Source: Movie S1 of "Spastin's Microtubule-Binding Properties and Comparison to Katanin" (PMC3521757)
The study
The authors use purified proteins, without cells, to examine how the microtubule-severing AAA ATPases spastin and katanin interact with microtubules.

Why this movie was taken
It is the example recording for the single-molecule assay of spastin. Paclitaxel-stabilised microtubules from pig brain tubulin, labelled with Alexa Fluor 555 (red), are attached by anti-tubulin antibodies to the surface of a flow cell. Human spastin lacking its first 226 residues, with GFP at its N-terminus (GFP-Δ227 HsSpastin, green), is added; the text describes this assay at 5-10 nM enzyme with 1 mM ATP. Imaging is by TIRF microscopy, which detects fluorescence close to the glass. There is one panel, a red and green overlay. The image height is 13.3 µm. The caption says it plays in real time; the printed clock runs from 00:00 to 06:07, probably min:s, but its units are not stated and the frame interval of this file is not given.

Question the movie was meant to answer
How do individual GFP-spastin spots behave over time in relation to the microtubules?

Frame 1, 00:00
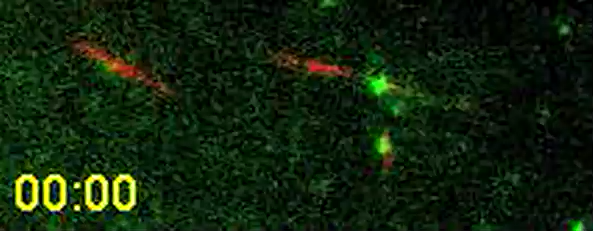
Purified spastin is meeting stabilised microtubules here, with no cell around them. Spastin is an AAA ATPase. Other work indicates that it assembles into a hexamer on the microtubule, grips the acidic tubulin tails and uses ATP to pull on them through its central pore, removing tubulin until the lattice breaks. This truncated form lacks the N-terminal region, including the MIT domain, but keeps the microtubule-binding and ATPase domains. Paclitaxel suppresses spontaneous depolymerisation, so lattice loss would point towards the enzyme, although photobleaching or detachment from the antibodies could look similar. At nanomolar spastin, the assay can ask whether individual spots stay put, diffuse along the lattice or let go.

At the start, the microtubules are unevenly bright and sparsely occupied. One about 6–7 µm long carries a weak GFP-spastin signal partway along it. The strongest spot lies just beyond the bright segment of a second, roughly in line with a fainter stretch on the far side, so it may sit on a dim or already interrupted lattice. Another overlaps a short microtubule piece below. Spots with no visible microtubule are probably stuck to the glass. One frame cannot reveal motion, dwell time or severing, and the brightest spots may contain several spastin molecules.

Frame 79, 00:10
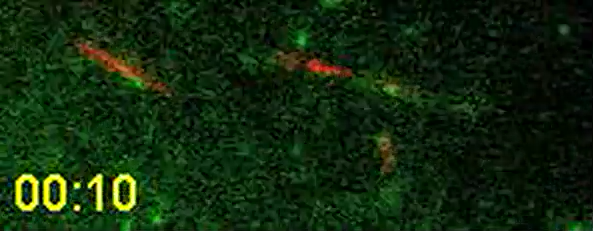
Spastin is diffusing along the microtubule lattice as well as binding and letting go. The clearest case is on the long microtubule, where GFP-spastin signal moves about 2 µm toward one end between 00:04 and 00:07, then about 1 µm back by 00:09. Such a reversal along one axis suits one-dimensional diffusion better than directed transport, probably through weak, rapidly renewed contacts with the acidic tubulin tails.

On the second microtubule, the strongest spot shifts over 1 µm to the end of the bright segment within a second, hardly moves for about three seconds, then lies about 2.5 µm farther along, across that segment, by 00:05, and is gone by 00:06. Its disappearance could be unbinding or photobleaching. Its path along the dim stretch makes the earlier idea of an interrupted lattice less likely.

Spastin on the short piece also comes and goes. In contrast, two spots off visible lattice hold their places for seconds before fading, as expected for glass-stuck protein. The microtubules show no clear break or shortening, so spastin can visit without visibly severing.

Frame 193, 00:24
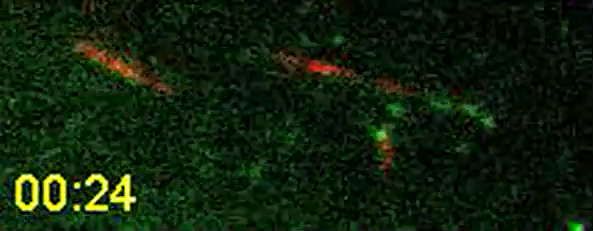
Spastin is diffusing along the lattice again, this time on the dim far stretch of the second microtubule. A bright spot there at 00:17 has shifted about 1.5 µm outward by 00:22. By 00:24 it has given way to weaker patches reaching roughly 2 µm farther, along a curved line. This could be a cluster coming apart, several molecules, or replacement by new arrivals. The curve probably follows a poorly labelled continuation of the microtubule. This second outward track does not establish directed motion, since the first strong spot also travelled the opposite way.

On the long microtubule, spastin signal shifts over 1 µm toward one end by 00:12, fades by 00:17 and faintly reappears. On the short piece, it shows at one end at 00:19 and the other at 00:24, from sliding or rebinding.

A spot between the dim stretch and the short piece holds still from 00:14, slowly dimming, so it is probably glass-bound. No new break or shortening is convincing; the faint gap beside the bright segment was already present.

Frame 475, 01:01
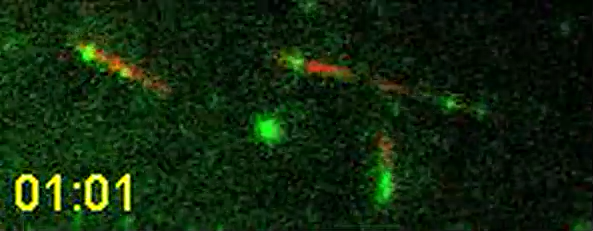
Spastin keeps exchanging with the microtubules, and one spot now settles for about 20 seconds. On the second microtubule, GFP-spastin binds near the outer end of the bright segment at 00:34. A partner wanders about 1 µm along the segment and is gone by 00:39, while the spot itself keeps one position and only weakens after 00:50. So firm and mobile binding occur side by side on the same lattice. Brief visits also mark the faint gap just beyond, at 00:43 and again at 00:57–00:59, so dimly labelled lattice probably runs through it.

On the long microtubule, spastin appears at one end at 00:30, at the opposite end from 00:35 to 00:43, and nearer the first end by 00:54. From 00:56 a much stronger signal holds the opposite end through 01:01. With no preferred end, this fits diffusion plus rebinding better than directed transport.

The "short piece" may be part of a longer microtubule, since spastin binds up to about 2 µm beyond its visible end, in line with it. The spot I called glass-bound vanishes by 00:30 and returns at the same place by 00:43, suggesting repeated binding at a sticky site or on hidden lattice. The large off-lattice spot new at 01:01 is probably an aggregate landing.

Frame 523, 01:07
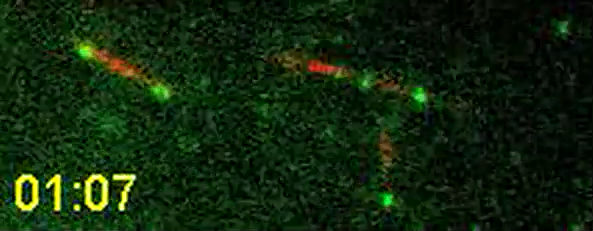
Spastin lingers at some lattice sites for seconds while turning over quickly at others. On the long microtubule, GFP-spastin stays at the end it marked at 01:01. The other end becomes occupied by 01:04 and remains so at 01:07, so at least two molecules or clusters are bound. A mid-lattice signal at 01:03 might have slid there, but 3 µm in about a second makes fresh binding at least as likely. Ends may briefly hold diffusing spastin, though this is too few cases to show a preference.

Beyond the visible short piece, spastin barely moves until 01:05, then lies about 0.8 µm farther out by 01:06, in line with the piece. That supports the dim continuation and pause-and-slide diffusion. On the second microtubule's far stretch, spastin is lost by 01:04, returns at 01:05, fades, and is bright again at 01:07.

The large off-lattice spot disappears within about a second, so it was a brief visit, not lasting attachment. No lattice loss is evident.

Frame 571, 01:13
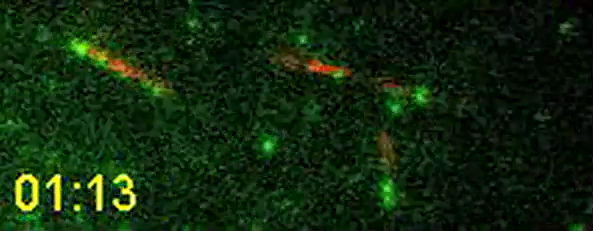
Spastin now shows its two behaviours side by side, holding some lattice sites while neighbouring signal moves. On the second microtubule's far stretch, a bright GFP-spastin spot keeps its position from 01:07 to 01:13. A weaker signal beside it at 01:08–01:09 gives way to faint patches about 1.5 µm farther out by 01:12. One molecule may have left a cluster and slid away, or new arrivals may have bound. On the long microtubule, the strong signal likewise stays at its end throughout, while weaker signals appear mid-lattice at 01:08–01:10 and at the opposite end. The two stationary signals may be more firmly bound oligomers, or spastin partly stuck to the glass there.

Below the short piece, spastin shifts back and forth by about 0.5 µm, which suits confined diffusion better than directed travel.

At 01:13 spastin reappears between the dim stretch and the short piece, near the site I called glass-bound, consistent with repeated binding there. The tubulin signal shows no new break along the occupied stretches.

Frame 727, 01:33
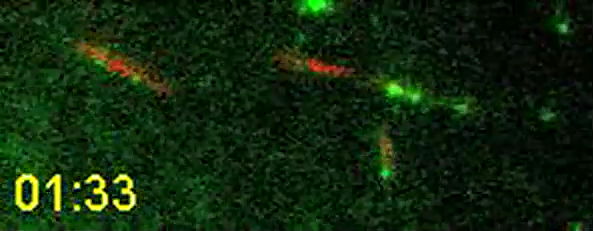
Long-bound spastin now sits beside spastin that slides. On the second microtubule's far stretch, the GFP-spastin cluster stays within about 0.4 µm of its place throughout, creeping slightly inward, and a weaker spot about 2.7 µm farther out holds steadily from 01:17. These are probably firmly bound oligomers or partly glass-stuck protein. Their survival suggests that photobleaching alone may not explain visits of a second or two, although a cluster would bleach more gradually. At 01:33 a brighter signal joins about 1.4 µm inward, from fresh binding or sliding.

On the long microtubule, the strong end cluster weakens from 01:20 and is gone by 01:27, ending a stay of about 30 seconds. Spastin near the opposite end then moves about 1.7 µm inward between 01:28 and 01:32. It is followed closely enough to favour sliding by one molecule or cluster, probably diffusion, although this stretch goes only one way.

Below the short piece, spastin shifts about 0.8 µm inward by 01:21, pauses, and shifts nearly as far again by 01:28, where it stays. Pausing and sliding thus recur on all three tracks. No new break or shortening is convincing.

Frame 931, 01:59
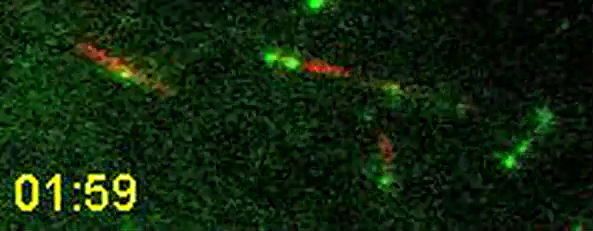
Spastin holds one lattice site for about 25 seconds, then begins to outline what is probably a fourth, barely labelled microtubule. On the second microtubule, the bright GFP-spastin cluster that arrived at 01:33 stays within measurement error of one position and fades slowly from about 01:48, leaving weak signal by 01:59. Its outward neighbour dims by 01:44, brightens by 01:48 and is lost by 01:54, so that older site was refilled rather than held by one unchanging cluster. A cluster that bleaches or dissociates molecule by molecule would fade gradually like this.

On the long microtubule, spastin moves about 1.5 µm between 01:41 and 01:43, then occupies a mid-lattice site from 01:49 onward. Two strong spots mark the second microtubule's near end at 01:59.

By 01:55 two new spots appear off visible lattice, in line with a site that spastin has marked since about 01:15. The three span about 3.4 µm. The middle one shifts by up to 0.5 µm along the line while the others hold. That favours spastin binding to hidden lattice already in place over an aggregate, though a spastin-carrying microtubule settling into the TIRF zone could look similar.

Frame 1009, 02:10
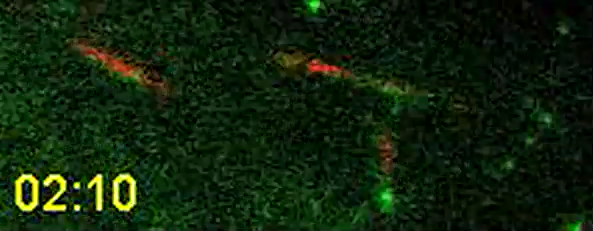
Spastin is mostly letting go in this interval. The two strong GFP-spastin spots at the end of the second microtubule are gone by 02:01, after only a second or two. On the long microtubule, the mid-lattice site that spastin has occupied since 01:49 brightens once more at 02:06 and is largely empty by 02:08, ending a stay of nearly 20 seconds.

In the off-lattice row, the outermost spot keeps its brightness until about 02:05, then falls within two seconds to less than half and stays there, as expected if part of a small cluster dissociates or bleaches. The middle spot wanders by about half a micrometre and dims. Fixed and wandering spastin on one line fits a barely labelled microtubule.

Beyond the short piece, spastin shifts about 0.8 µm outward by 02:05, dims, then shines strongly near there at 02:10, perhaps a new arrival. Another off-lattice spot is present at 02:05–02:06 and gone by 02:08, probably a brief contact with glass.

Tubulin still shows where spastin has left. However, it has neither dimmed nor shifted since the start, apart from changes that follow the GFP, so it may be one image laid under the spastin recording. It would then be unable to report lattice loss.

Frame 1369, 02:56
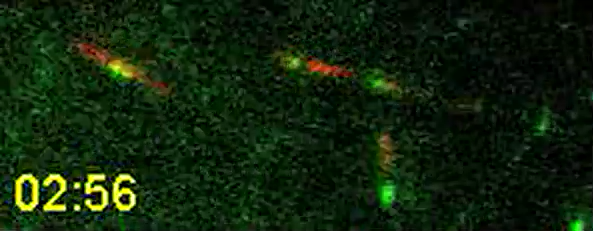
Spastin is creeping back and forth along the second microtubule's dim stretch. A bright GFP-spastin spot appears there at 02:37, drifts about 0.5 µm outward by 02:44, then about 1 µm inward by 02:56, without a gap. The reversal and small steps suit slow one-dimensional diffusion, with far stronger retention than the molecules that leave within a second or two. An earlier signal sat on the same stretch from 02:24 to 02:35.

On the long microtubule, spastin moves about 1 µm inward from one end at 02:25–02:27 and leaves. A second visitor moves about 0.9 µm toward the opposite end from 02:41 to 02:44, returns part of the way, and is lost by 02:49. Little is there for about six seconds, so the mid-lattice spot at 02:56 is a new arrival, not the earlier one sliding.

Beyond the short piece, the strong signal is gone by 02:18. Weaker signal lies on the piece itself at intervals, and a bright spot is back at nearly the original position by 02:56.

The off-lattice row brightens again along the same line by 02:18, then weakens. Bleaching alone cannot explain that recovery; repeated binding to hidden lattice is likely.

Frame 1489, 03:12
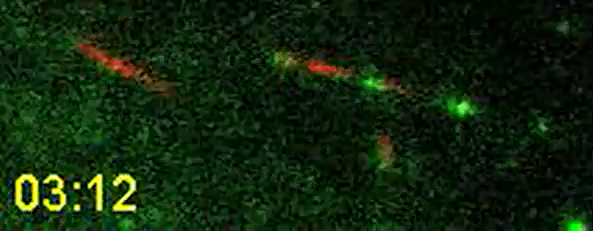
Spastin is diffusing back and forth on the long microtubule and probably between the unseen lattice and the labelled short piece. On the long microtubule, the GFP-spastin spot moves about 1.3 µm one way by 03:00 and about 1 µm back by 03:01, then weakens and is gone by 03:07. This reversal is followed closely enough to favour diffusion over replacement.

The spot beyond the short piece moves about 0.5 µm outward by 02:59 and returns by 03:01. At 03:02 signal lies on the piece, nearly 2 µm away, then shifts about 0.7 µm back outward by 03:08 before dimming. The jump could be a fast slide or a fresh arrival, since a weak spot was also present at the piece's other end from 02:57. Reversals along one line strengthen the case for a dim continuation over sticky glass.

Elsewhere spastin dwells. On the second microtubule's far tip, a bright spot arrives at 02:57 and stays until 03:12, creeping only a few tenths of a micrometre; weaker signal joins its inward side at 03:09. Spastin also holds the start of the dim stretch and, from 03:02, the near end. One molecule type thus wanders and sits still at the same time on neighbouring lattice.

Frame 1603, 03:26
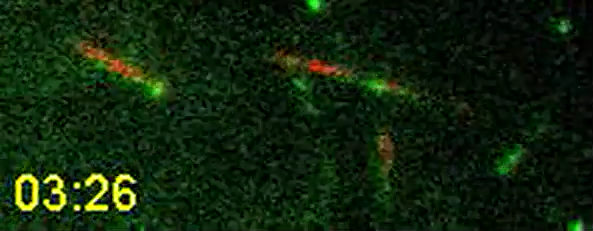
Spastin is travelling or rebinding along the same unseen lattice that it outlined around 01:55. A spot marks the end of that line at 03:20, lies midway along it at 03:21 and about 3.5 µm from its start at 03:22. Signal then stays in that far part, elongated along the line, and by 03:26 partly separates into two. Covering the line in under two seconds is fast compared with the slower creeping seen elsewhere, so sequential binding of different molecules is as likely as one slide. Either way, spastin follows the axis set by the earlier row, which supports a barely labelled microtubule.

On the second microtubule's far tip, the long-dwelling spastin holds to 03:14, dims by 03:16 and is lost by 03:21, ending a stay of more than 20 seconds. Weak signal extends inward from it at 03:16–03:19, so some spastin may have slid away rather than simply dissociating or bleaching. Spastin meanwhile leaves the microtubule's opposite end by 03:16, reloads it from 03:21, strongly at 03:24, and mostly leaves again by 03:27, while one end of the long microtubule is strongly reoccupied at 03:26. No new break or shortening is convincing.

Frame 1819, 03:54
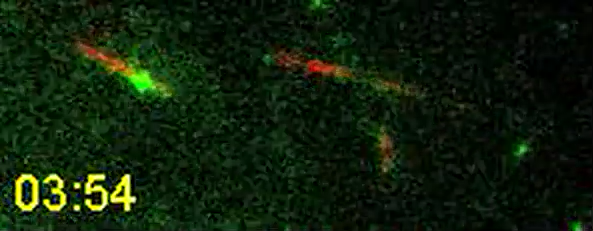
Spastin is repeatedly reloading the unseen lattice, which strengthens the case for a barely labelled microtubule. The elongated GFP-spastin signal stays until 03:31, gives way to weaker spots by 03:36, and at 03:40 spastin is spread over about 4 µm of the same line. Most is gone by 03:45, but spots return along that line at 03:49, leaving one by 03:54. A loose aggregate would not easily empty and refill this way.

On the long microtubule, spastin moves inward from the end to mid-lattice by 03:36, spreads over the outer half at 03:40 and has largely left by 03:45. At 03:50 a very bright signal appears there in under a second and then keeps its place to 03:54. So sudden a rise after near-emptiness is more likely a ready-made cluster or aggregate landing than single molecules sliding together.

On the second microtubule, spastin shifts about 0.8 µm to the near end by 03:36, then leaves; two spots occupy the dim stretch and its inner edge at 03:49 and are gone by 03:54. Turnover continues without a visible break.

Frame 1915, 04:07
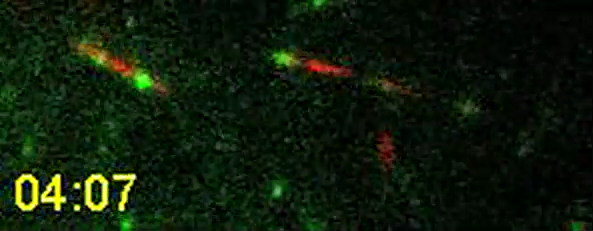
Spastin now holds one site on the long microtubule while exchanging around it. The very bright GFP-spastin cluster stays put for the full 13 seconds, with no measurable wandering, so it is bound more firmly than the sliding molecules, probably as an oligomer or several molecules, though part of it could be stuck to the glass. Weaker signal beside it at 03:56 is gone by 03:58, and signal outward toward the nearer end is gone by 04:07. Tubulin shows on both sides of the cluster, but this signal is so constant that it may not report loss.

On the second microtubule, spastin marks the dim stretch at 03:58 and spreads outward along it by 04:02, from sliding or new binding, while the near end fills from about 04:01 and is most strongly loaded at 04:06–04:07. The gap beside the bright segment looks clearer because spastin has left it; it was there from the start. The short piece is visited at opposite ends at 04:00 and 04:05, then vacated.

On the unseen lattice, spastin dims by 03:58 and brightens again at the same place by 04:04, apparently without the site emptying fully. An off-lattice spot holds from 03:56 to 04:02, then fades, probably spastin on glass.

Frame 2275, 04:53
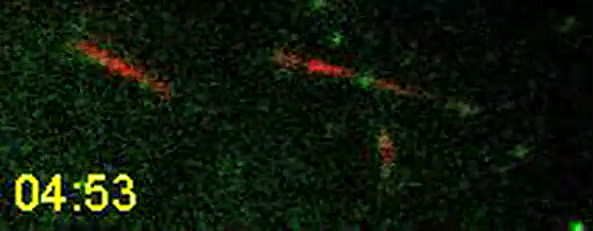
Spastin gives its clearest diffusion here, on the second microtubule, while the firmly held cluster on the long microtubule fades. From 04:18 a GFP-spastin spot on the dim stretch moves about 1.2 µm outward by 04:25, turns, and is back near its starting point by 04:34. It is visible throughout, and its mean squared displacement grows roughly in proportion to time, as one-dimensional diffusion predicts, at roughly 0.04 µm²/s. Spastin then lies farther out by 04:37 and mainly in the faint gap by 04:45, which it still holds at 04:53, further support for dim, unbroken lattice there.

On the long microtubule, the cluster stays bright until about 04:10, then declines gradually until 04:37 without moving. Gradual loss of signal from a fixed spot probably means that several molecules dissociate or bleach in turn. Weak signal returns at the same site at 04:45.

On the unseen lattice, spastin shifts outward by about 2 µm between 04:12 and 04:24, probably sliding on hidden lattice, though other spots on the line allow replacement. On the short piece, a bright spot arrives at 04:19, hardly moves until 04:32, and fades by 04:37. The near end of the second microtubule is vacated by 04:22.

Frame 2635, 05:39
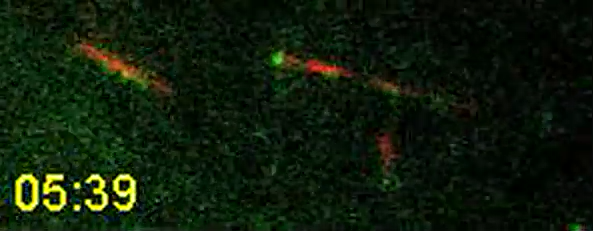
Spastin is still cycling on and off reusable lattice sites late in the recording. On the long microtubule, GFP-spastin occupies a mid-lattice site from 05:00; at 05:14–05:17 some signal moves more than 1 µm toward one end while some stays, and little is left by 05:24. A spot about 2 µm along at 05:32 is therefore probably a new arrival, not the earlier one sliding.

The second microtubule's near end loads briefly at 05:01, is vacated by 05:08, and from 05:35 is held by a strong spot that jitters over about half a micrometre without leaving. The end may be a favoured pausing or binding site. At the far tip, weak spastin drifts about half a micrometre outward by 05:00 and remains within that range until 05:12. Spastin fills the dim stretch at 05:13–05:19, so spastin can still bind there late in the recording.

On the unseen lattice, spastin now marks only one end: it arrives at 05:13–05:14, stays put for about 20 seconds, and is weak by 05:35. On the short piece, a spot appearing at 05:20 keeps near one position until 05:34, then moves about 1.5 µm outward by 05:38, pausing and then sliding.

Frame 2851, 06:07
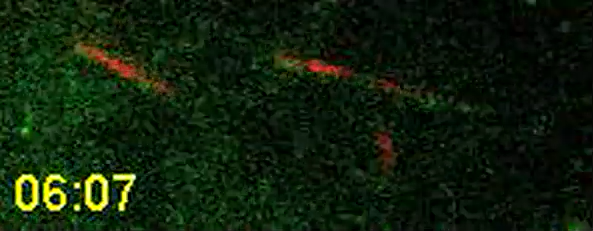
Spastin finishes the recording by diffusing and turning over once more, leaving its tracks nearly bare. Just beyond the short piece's brighter part, GFP-spastin wanders over about 1.7 µm from 05:42 to 06:02, reversing several times, and is lost by 06:07. Such unbiased motion over 20 seconds suits confined diffusion. On the second microtubule, spastin leaves the near end by 05:44, while a spot beside the faint gap holds from 05:44 to 05:49. Signal returns near the end at 05:58 and shifts over 1 µm inward by 06:05. On the long microtubule, weak spastin makes separate brief visits within about half a micrometre from 05:58 to 06:03, then leaves.

The tubulin signal is unchanged, within about 3% of its starting brightness and without measurable drift. Six minutes without bleaching suggests a single tubulin image laid under the spastin recording, so it cannot by itself exclude severing. Better evidence for surviving tracks is that spastin still binds along them in the last minute. Other work indicates that spastin can extract tubulin subunits without at once cutting through (PMC13229199), which this view would also miss. Under these sparse conditions, spastin binds, pauses, diffuses and dissociates without convincing severing.

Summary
Purified GFP-spastin searches stabilised microtubules by repeatedly binding, pausing, diffusing and letting go. Known from other work, spastin grips acidic tubulin tails and, as an ATP-driven hexamer, extracts tubulin (PMC13229199). Here only the search is convincing. On the long microtubule one signal moved about 2 µm and half-way back between 00:04 and 00:09. On the second microtubule's dim stretch, spots seen continuously moved out and back at 02:37–02:56 and, most clearly, 04:18–04:34. Other spastin stayed put: about 30 seconds at one end of the long microtubule (00:56–01:26), about 25 on the dim stretch (01:33–01:58), and a very bright cluster on the long microtubule that landed at 03:50, held its brightness until about 04:10 and faded by about 04:37. Spots also lit up one line with almost no tubulin signal, probably barely labelled lattice. Occupancy rose and fell, with no steady build-up, and the tracks were nearly bare by 06:07.

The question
Largely answered in kind, not in numbers. Individual GFP-spastin spots behave in several ways: some visit for a second or two, some wander along the microtubule axis with reversals, and some hold one site for tens of seconds. Reversals without consistent direction, and displacement that grows with time as expected for random motion, support one-dimensional diffusion. Four short tracks (00:04–00:10, 02:37–03:01, 02:56–03:04, 04:18–04:34) give roughly 0.02–0.2 µm²/s if the clock is min:s, whereas the 03:50 cluster did not move measurably. Severing is not evident, but the test is weak. The tubulin signal stays within about 3% of its starting brightness, so it may be one still image. The same construct is active in the companion Movie S3, where most tubulin signal is lost in about 45 seconds; its enzyme concentration is not given in the caption. This movie does not establish molecule number or true dwell times, because neighbours can replace one another and bleaching can mimic release.

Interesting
1. Spastin reloads the second microtubule's near end (01:59, 03:02–03:15, 03:24, 04:01–04:19, 05:35–05:44). Ends might slow diffusion or expose better binding sites. Confidence is low to moderate, since sticky glass could contribute and mid-lattice sites are also reused. Compare end and mid-lattice dwell times on many polarity-marked microtubules, with tubulin-free glass as a control.

2. Fixed bright clusters and wandering spots share the same lattice. The clusters may be oligomers that are incomplete, inactive or partly stuck to the glass; they arrive suddenly and fade gradually, which suggests many molecules. I am fairly sure of the dwell, unsure of the composition. Count bleaching steps, vary ATP and spastin concentration, and test an ATPase-dead mutant while recording tubulin live, so that lattice loss under each cluster can be seen.

3. Spastin repeatedly marks a line without visible tubulin. The row at 01:55, the signals at 03:20–03:54 and the outward shift at 04:12–04:24 all fall on it, so there is one unseen lattice rather than several. Dim labelling is likelier than an aggregate, with fairly good confidence; residual tubulin on the glass is another possibility. Label-free interference reflection imaging or anti-tubulin staining afterwards would show whether a microtubule is there.

